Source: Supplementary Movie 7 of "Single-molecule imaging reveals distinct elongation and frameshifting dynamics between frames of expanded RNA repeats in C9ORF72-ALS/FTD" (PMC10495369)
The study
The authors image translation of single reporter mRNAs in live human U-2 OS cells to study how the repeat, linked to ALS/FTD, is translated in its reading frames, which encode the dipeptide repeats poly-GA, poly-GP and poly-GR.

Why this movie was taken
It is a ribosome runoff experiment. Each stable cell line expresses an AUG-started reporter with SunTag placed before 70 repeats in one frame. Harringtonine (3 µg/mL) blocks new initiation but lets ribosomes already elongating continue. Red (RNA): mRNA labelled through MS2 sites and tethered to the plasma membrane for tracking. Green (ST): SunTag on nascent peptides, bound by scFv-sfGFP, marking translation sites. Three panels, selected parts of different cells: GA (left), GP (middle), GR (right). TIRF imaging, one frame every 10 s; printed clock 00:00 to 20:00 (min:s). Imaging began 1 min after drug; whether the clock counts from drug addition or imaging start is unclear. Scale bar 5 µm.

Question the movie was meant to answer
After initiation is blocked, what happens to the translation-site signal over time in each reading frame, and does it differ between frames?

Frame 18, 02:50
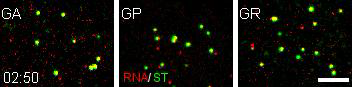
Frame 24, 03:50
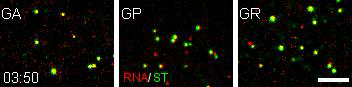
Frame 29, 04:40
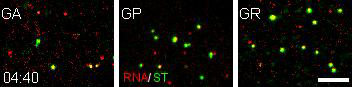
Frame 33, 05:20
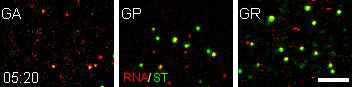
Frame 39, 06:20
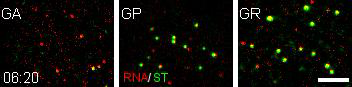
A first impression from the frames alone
One GR mRNA shows a complete load, hold and one-step loss cycle after the initiation block. Frames: no SunTag until about 02:30, then a gain over a few minutes, a long hold, and loss in one 10 s step at 16:10 with RNA remaining. Inference: this may be one ribosome or a small convoy crossing the tag, stalling in the repeats for about 10 min and leaving. It would measure dwell on a nearly synchronous load, which mixed polysomes cannot give. Ribosome number is unknown.

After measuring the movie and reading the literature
One repeat mRNA: load, long hold, abrupt loss
After new translation starts were blocked, one silent poly-GR mRNA lit up over about 2.7 minutes, stayed lit for about 11 minutes and went dark between two frames, as one ribosome or a few close together would do if they crossed the tag quickly and the repeat slowly.

The main limit first: this is one complete event in one cell, on a clipped display movie. How many ribosomes were involved, whether they stalled, and how they left are not tested.

What is seen is real. Two silent mRNAs lie side by side in the GR cell. The lower one gains SunTag from clock 2.0 min over 2.7 min (95% 2.1-3.4), holds for about 11 min and drops to background between 16:00 and 16:10, while its RNA stays visible. A ramp fits better than one step, and slightly better than two. Unsaturated rim pixels give the same ramp, but a hold that slowly declines. Of tracked mRNAs silent at the start, two of five in GR load later, against none of one in GA and none of two in GP, too few to compare frames. The second GR loader is still lit at 20:00. Movie 9 offers only one ambiguous riser.

Against a simple reading: red falls by a third at this loss. The other GR sites show no fall of that size, so this is local; similar falls occurred at five of seven other losses. A free green particle also overlaps the site at 16:30-17:00, after the loss.

The timing fits the source paper. Ordinary elongation at 3.6 amino acids per second makes an assumed 560-700 residue tag in 2.6-3.2 min; the mean 15-fold GR slowing adds 9.7 min, and the assumed degron about one more. One ribosome therefore suffices. But brightness in unsaturated pixels is 1.2 to 2.2 times that of two other GR sites before their last loss, so two is as acceptable. Uniformly slow elongation predicts the same trace as a stall. Initiation just before the drug took effect and slight leakage cannot be told apart.

The paper reports slow GR run-off and abrupt drops in mRNAs lit at time zero (Fig. 4). Fig. 6 and Supplementary Fig. 5 show survival curves and FRAP averages, not late loaders. Its Methods discard mRNAs that start below 10% of maximum; this one starts at about 6%, although the second late loader, at about 13%, might pass. The nearest published case, Yan and colleagues, shows the same rise, plateau and abrupt loss for calibrated single ribosomes. What remains is one instance on a GR repeat during a block: a useful pointer to a discarded class of traces, but not a new kind of behaviour.

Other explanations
1. Two or three ribosomes in convoy (30%, inside the family above). For: ring brightness up to 2.2 times terminal sites. Against: ramp equals one tag crossing, and they must leave within one 10 s frame.
2. Partial loss of the RNA or an axial move at 16:10 (about 10%). For: red falls to 0.64 locally while neighbours do not. Against: green falls to background while red stays visible for 4 min; similar red falls occur at 5 of 7 other green losses.
3. A free or already-lit particle docking and leaving (about 8%). For: free particles exist and one overlaps at 16:30. Against: graded gain on the tracked RNA, co-movement for about 13 min.
4. Bleaching or mRNA cleavage (about 7%). Single-frame loss argues against bleaching; cleavage leaving the MS2 part tethered is not excluded.
Timing sub-question: initiation just before the drug acted versus leakage afterwards cannot be separated, because clock zero is ambiguous by 1 min and drug entry takes unknown time.

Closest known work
PMC4889334 (Yan et al. 2016, opened) is nearest: silent mRNAs gain weak SunTag signal, plateau and lose it abruptly after 6-8 min, read as single ribosomes and calibrated to single proteins; also variable pausing at Xbp1 during run-off. Same: signature, tag, tethering. Left as new: one such trace on a GR repeat, during a harringtonine block, with a longer hold.
PMC10495369 (source, opened): same movie and slow-GR conclusion, from mRNAs lit at time zero.
PMC12436648 (opened around search words): same laboratory, run-off survival curves on poly(A); no late-loader trace seen in those passages.
Abstracts only: PMC6816579, PMC13090027 (modelling); PMC7124463, PMC9120013 (GR/PR and ribosomes).

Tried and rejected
Docking particle as the gain (graded on the tracked RNA). One- or two-step gain (fits worse; two-step only slightly). Clipping as the cause of the ramp end (unsaturated rings agree). Whole-field focus or display change at 16:10 (5 of 6 other GR sites keep green; the sixth lost it earlier). The 16:30-17:00 flash as new translation (offset, very bright, gone by frame 104). A clean repeat in Movie 9 (one ambiguous riser only). Exact ribosome count from brightness (gives 1.2-2.2, undecided). A frame difference in late loading (2/5, 0/1, 0/2: too few). My first loss-table script stopped early, so red at loss rests on seven sites.

